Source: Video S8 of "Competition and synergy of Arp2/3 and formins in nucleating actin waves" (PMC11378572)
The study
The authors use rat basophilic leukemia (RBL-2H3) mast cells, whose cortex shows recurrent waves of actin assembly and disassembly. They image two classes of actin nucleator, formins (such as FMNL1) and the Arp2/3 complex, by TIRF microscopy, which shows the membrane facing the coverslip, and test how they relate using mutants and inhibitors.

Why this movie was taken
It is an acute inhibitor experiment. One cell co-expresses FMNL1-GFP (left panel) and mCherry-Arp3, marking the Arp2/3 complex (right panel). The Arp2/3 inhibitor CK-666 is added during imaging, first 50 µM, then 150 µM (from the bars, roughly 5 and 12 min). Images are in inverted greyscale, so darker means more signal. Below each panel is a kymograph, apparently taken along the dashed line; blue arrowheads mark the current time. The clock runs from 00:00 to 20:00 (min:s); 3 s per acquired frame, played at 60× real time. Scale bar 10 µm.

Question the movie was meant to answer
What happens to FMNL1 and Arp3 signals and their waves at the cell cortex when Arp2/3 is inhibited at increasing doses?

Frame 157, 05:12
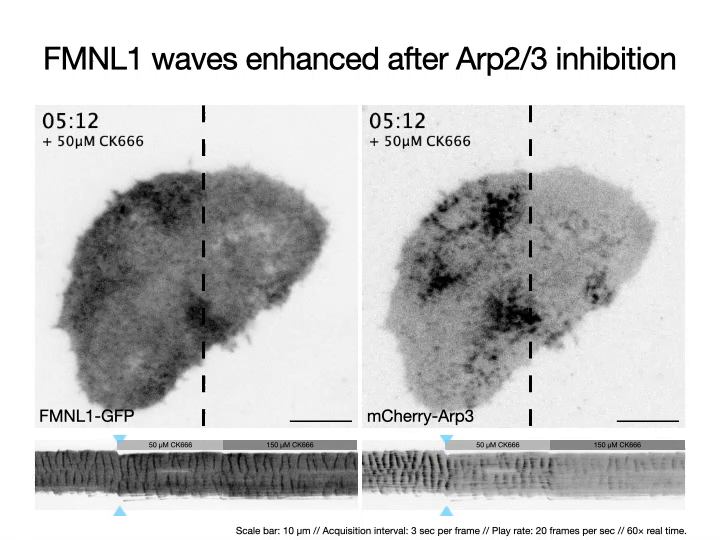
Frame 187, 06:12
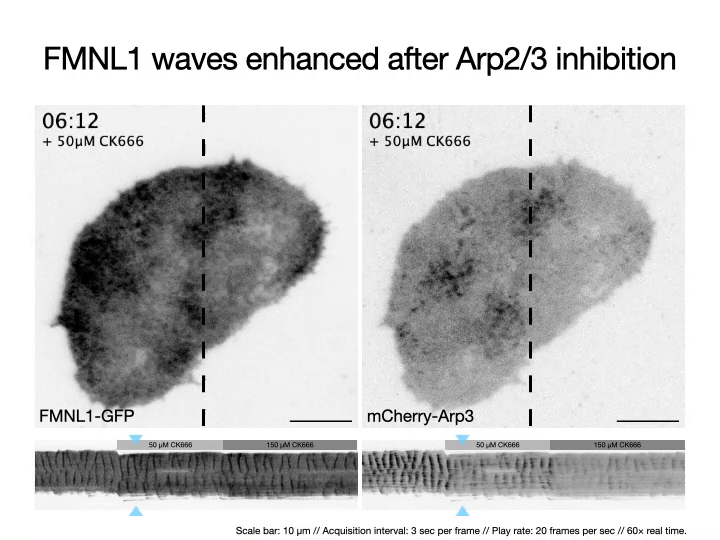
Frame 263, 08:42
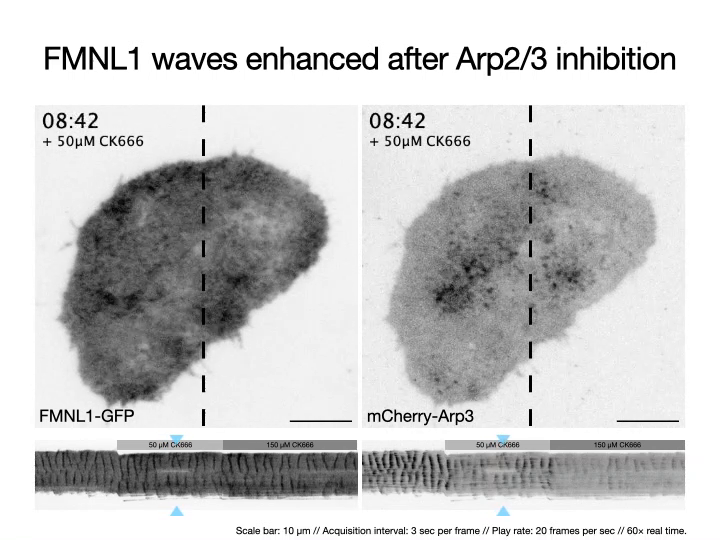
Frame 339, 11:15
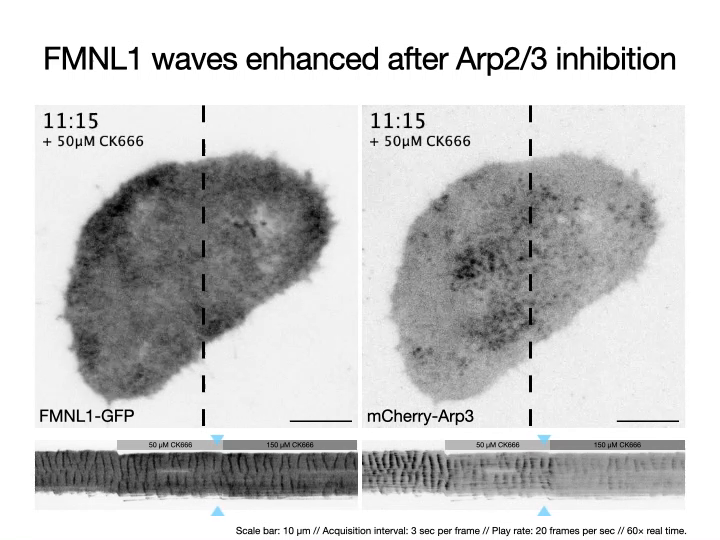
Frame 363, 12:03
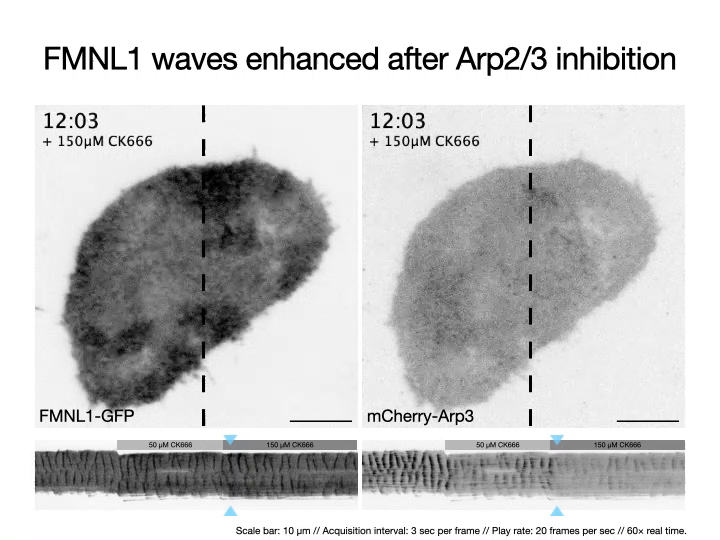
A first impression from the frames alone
FMNL1 enhancement after each CK-666 dose is transient; the second fades while Arp3 stays low. Seen: FMNL1 waves strengthen by about a quarter after 50 µM (e.g. 05:42-06:48), return to about pre-drug amplitude by about 10:00, strengthen again by about 30% around 12-13 min, then fall back by about 15 min. The first decline accompanies partial Arp3 recovery; the second occurs while Arp3 puncta are almost absent (13:42-14:48). Inference: simple steady-state restraint of FMNL1 by branched actin or by monomer competition predicts lasting enhancement, so the system appears to respond to the change in Arp2/3 activity and then adapt, perhaps through upstream GTPase feedback. Slow bleaching of FMNL1-GFP or a response to liquid addition could give the same shape.

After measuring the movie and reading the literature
Formin wave boost mostly fades under Arp2/3 block
In the one mast cell measured, each dose of an Arp2/3 blocker made waves of the formin FMNL1 roughly 30% stronger within about half a minute, and most of that gain was lost over the next few minutes, although after the second dose, when Arp2/3 waves stay weak, some of the gain may remain.

What cannot be tested comes first: there is no vehicle addition, no single-step dose and only one FMNL1 movie with the inhibitor. Everything below about FMNL1 is one cell, and its cause is open.

Mast cells carry waves in which the formin FMNL1 arrives just before Arp2/3. The paper reports that blocking Arp2/3 with CK-666 strengthens the FMNL1 waves. Does that last? In this cell, mostly not. Wave amplitude, measured per cycle and relative to its own trough so that uniform bleaching cancels, was 0.182 before drug, 0.244 just after 50 uM, 0.188 by 9-11 min, 0.247 just after 150 uM, 0.210 at 14-16 min and 0.192 at 16-18 min. Over the same windows Arp3 wave strength was 26, 14, 15, 7, 5 and 6.

I then varied tile size, peak threshold, registration and background. The first fade reaches baseline in 20 of 20 settings. The second boost weakens by 14-16 min in 20 of 20, but what remains at 18-20 min ranges from -7% to +25%, and is at least +5% in 16 of 20. Bleach-corrected absolute amplitude also stays 10-20% above pre-drug, and inner cortex rebounds at 18-20 min. A second boost that wholly vanishes is therefore not established; one that shrinks while Arp3 stays low is.

The cell moves at both additions, about 18 then 3 px, while boosts are similar; this argues against, but does not exclude, a response to liquid. Waves also slow, as the paper reports.

The fade was not reproduced in either other CK-666 movie. Active Cdc42 nearly doubles and stays up for almost 6 min. mDia3 rises after 50 uM, dips, and ends above its starting level. These are different proteins in different cells; they weigh against fading upstream Cdc42 and do not prove an FMNL1-specific step. Figure S6D shows one more FMNL1 cell, at 250 uM, dimming by eye.

Figure 5B already plots what appears to be this cell: two boosts, two declines, then two tall late peaks that argue against a complete fade. The text read does not mention decay, and the pooled peaks in Figures 7D and S7 have no time axis. Recovery within minutes under Arp2/3 inhibition is known in growth cones, through Rac1.

What is left as new is small: a one-cell measurement that the formin gain is not steady. It would matter if repeated against vehicle, because the authors infer a limiting factor that resets every cycle, whereas a minutes-long fade needs something slower.

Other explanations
1. Spontaneous waxing and waning of wave amplitude (about 20%). For: Figure 5A, with no drug marked, shows minute-scale amplitude changes, and the Figure 5B ROI wanders before drug. Against: both rises coincide with additions; pre-drug whole-cell windows vary about 6%, but over only 5 min.

2. Response to liquid addition that relaxes (about 20%). For: cell displaced at both additions; FMNL1 trough rises about 6% after each. Against: displacement about 18 then 3 px with similar boosts; Arp3 trough does not rise. Vehicle test could not be run.

3. Bleaching, wave slowing or analysis choice makes the second fade look complete (about 20%). For: late ratio 0.91-1.25 across settings. Against: a decline from 11.8-13.5 to 14-16 min in 20 of 20 settings, with bleaching cancelled.

4. Partial Arp3 recovery explains the first fade. Possible: rolling Arp3 amplitude goes about 27 to 39, against about 62 before, though SD only 13.6 to 15.2. It cannot explain the dose-2 fade.

5. Loss of active CK-666. Arp3 staying low argues against it at dose 2, though Arp3 SD creeps from 4.9 to 6.9.

6. Fixed steady-state competition, for Cdc42 or monomers. Predicts a lasting gain at dose 2: the late residual allows it in part; the fade disfavours it as the whole account.

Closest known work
Nearest: PMC11378572 (source, opened): same experiment, enhancement stated and trace plotted. New here: only the whole-cell measurement that the gain fades, in one cell.
PMC4713067 (opened, passages): in DRG growth cones, moderate CK-548 causes lamellipodial retraction that recovers in 5-8 min and needs Rac1. Same: minutes-scale recovery under Arp2/3 inhibition. Differs: cell, drug, GTPase, and motility rather than formin recruitment.
PMC7882613 (opened, passages): Arp3 loss over 96 h raises FMNL2/3 expression. Same antagonism; different timescale and mechanism.
PMC6830327 (abstract only): disrupting Arp2/3-branched actin lowers RhoA activity.
Five searches surfaced no transient formin-wave boost fading under Arp2/3 block; this covers open PMC titles and abstracts only.

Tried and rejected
Full return to baseline after dose 2: not robust, claim narrowed. Core percentiles and fixed-window percentiles mix bleaching, coverage and period; replaced by per-cycle amplitude. The mDia3 rows in a check used a wrong clock (file frozen from frame 601); corrected in a check. Gross defocus: texture stable. Cell movement moving tiles off their membrane: registration changes little, though the correction was vertical only and pre/post mean images correlate at 0.81. Phase registration failed on a file error; masks used instead.

